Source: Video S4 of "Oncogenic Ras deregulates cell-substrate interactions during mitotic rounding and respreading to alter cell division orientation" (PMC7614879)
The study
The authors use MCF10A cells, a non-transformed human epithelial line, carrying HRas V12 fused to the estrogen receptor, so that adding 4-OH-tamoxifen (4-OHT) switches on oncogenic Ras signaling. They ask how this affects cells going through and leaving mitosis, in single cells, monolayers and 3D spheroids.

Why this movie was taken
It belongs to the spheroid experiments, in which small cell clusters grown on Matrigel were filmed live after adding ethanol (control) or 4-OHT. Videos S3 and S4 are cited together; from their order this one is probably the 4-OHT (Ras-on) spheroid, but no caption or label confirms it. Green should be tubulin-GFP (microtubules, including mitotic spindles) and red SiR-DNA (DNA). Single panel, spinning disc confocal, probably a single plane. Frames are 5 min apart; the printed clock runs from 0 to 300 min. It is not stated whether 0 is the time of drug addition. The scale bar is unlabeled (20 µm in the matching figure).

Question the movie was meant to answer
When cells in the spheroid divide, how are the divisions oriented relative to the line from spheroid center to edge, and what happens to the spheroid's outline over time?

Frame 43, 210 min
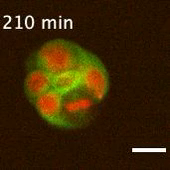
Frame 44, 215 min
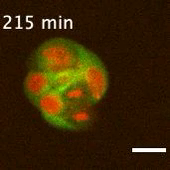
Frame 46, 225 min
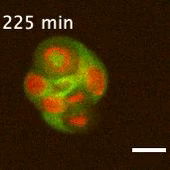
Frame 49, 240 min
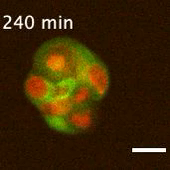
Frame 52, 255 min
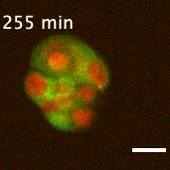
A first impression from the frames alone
A near-radial anaphase is converted after mitosis into an almost surface-parallel daughter pair. Seen: the 210 min plate lies close to the local surface, and the 215 min chromatid masses separate within about 15° of radial. The inner daughter's nucleus then moves into the surface notch while its sister stays near the edge, so their axis is about 70-80° from radial by 300 min. Separation stays near 14 µm, so the pair pivots instead of closing up. Established: displaced daughters can reintegrate in some epithelia. Inference: a Ras-affected cluster might still correct misoriented divisions through retained matrix contact, lateral adhesion or neighbor pressure. Scoring final daughter positions would then hide the spindle defect.

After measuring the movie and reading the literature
Inward-born daughter cell swings to the cluster surface
In one division, in one small cluster of human breast epithelial cells with (probably) a cancer gene switched on, a daughter born pointing inward moved outward within about an hour and a half, leaving both sisters side by side at the surface.

This rests on one division. There is no repeat, no control division that began the same way, and no test of cause; none can be made from these files.

One dim, low-tubulin cell at the lower right of the cluster splits at 215 min. One daughter goes towards the middle, the other towards the edge. The first reader said that the pair then turns until it lies along the surface, and the pixels agree. The axis goes from about 15° to 73-76° from radial, with three ways of drawing the outline and five tracker settings. The sisters stay 13-15 µm apart. The outer one moves only 2.5-4 µm relative to the cluster, while the inner one moves about 12 µm and ends 10 µm further out. The line through two neighbours turns slightly the other way, so the cluster did not simply rotate.

Several measurements limit the claim. The true axis turn is about 37°; the rest is the pair sliding round the cluster. The anaphase was oblique, about 39° from the local surface normal. Earlier in the film interphase nuclei travelled as far, though round the cluster and at most about 4 µm outward; those tracks are rough. The right neighbour moved about 3.5 µm away, opening space. A central nucleus appears behind the daughter, but only after the turn is well under way, so it does not start it.

Repositioning is therefore seen. Whether it is a directed correction, or ordinary movement into free space, cannot be told. Matrix contact, adhesion and pressure are untested. In the control spheroid the one trackable division starts and stays tangential, which checks the measurement but does not test correction.

The paper uses this same division as its Ras-on example in Figure 6I, but the strip stops soon after anaphase. Its plotted angle is measured at anaphase, so later movement does not hide its result. I found nothing on where spheroid daughters end up. The authors report that Ras cells fail to correct errors after shake-off, which speaks against a preserved correction in general.

The nearest known result, in mouse epidermis, shows oblique anaphases corrected within an hour, towards planar when basal contact is kept. Intestinal organoids show that spindle angle poorly predicts sister separation. What is left as new is a single example in a Ras-activated mammary cluster. The deciding test is to score the authors' 71 divisions again one to two hours after anaphase, in control and Ras spheroids.

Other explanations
1. Ordinary cell movement or packing in a loosely ordered cluster. For: earlier interphase nuclei travel similar distances; outline becomes lobed; right neighbour moves away. Against: earlier movement was round the cluster, not outward. About 55% as the main driver.
2. Pushing by the central nucleus that appears behind the daughter. Tested: red signal there stays at baseline (103-107) from 220 to 245 min and rises to 182 only by 275 min, while the axis has already turned to 36° by 245 min. That nucleus follows and does not start the move. Pushing by unseen cells is untested. About 10%, within rival 1.
3. Whole-cluster tilt or rotation during the turn. Against: the line through 2 neighbours turns about 10° the opposite way. The third neighbour could not be tracked. About 7%.
4. Identity swap with a neighbour. Against: small steps, low-GFP cytoplasm, five tracker settings agree. About 5%.
5. Depth movement or stacking. Constant in-plane spacing and similar brightness argue against it; one plane cannot exclude part of it. About 10%.
6. Exaggeration by the radial reference: partly true (37° real axis turn, about 47° relative to the neighbours).

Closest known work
Nearest opened: PMC6959978, Lough et al. 2019. In mouse epidermis oblique anaphases reorient to planar or perpendicular within an hour; retained basal contact predicts planar, and vinculin, α-E-catenin and afadin are needed. Same: oblique anaphase becoming a surface-parallel pair on a similar timescale. Differs: many cells, stratified tissue, membrane markers, no Ras. Left as new here: one example in a probably Ras-activated MCF10A cluster.
PMC5702049 (opened): intestinal organoids; a basal process tethers mitotic cells, and spindle angle is not a reliable measure of later sister separation.
PMC8959941 (opened): review; rescue mechanisms such as reintegration, first found in Drosophila, await confirmation in mammalian tissues.
PMC4169663 (opened): review of mechanisms limiting the effects of spindle misorientation.
PMC4878657, Bergstralh et al. 2015 (lateral adhesion drives reintegration): not available; known by title and citing papers.
PMC6023609 (abstract only): daughters displaced apically during cytokinesis in organoids.
No report in Ras-activated MCF10A spheroids found in ten searches.

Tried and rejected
Cluster rotation during the turn and identity swap: judged unlikely. Push by the central nucleus: it arrives too late to start the move. Claim that neighbours hardly move: narrowed, as the right one shifts about 3.5 µm. Claim that the movement is unusually large: dropped after the interphase null. Claim that dim GFP explains the notch: narrowed. Top-cell division in this movie (plate seen face-on, two nuclei in plane by 300 min): suggestive, sisters not assignable, not counted. Left and inner S3 divisions: overlapping, not counted. S3 track after frame 53 jumped to a neighbour (22 µm), discarded. The lower-left neighbour track hopped and was not used. A first null run crashed after trackers failed and was redone with a step limit; L1/L2 and bottom/R tracks still merge. First distances printed as infinite because the bar was missed; recomputed.

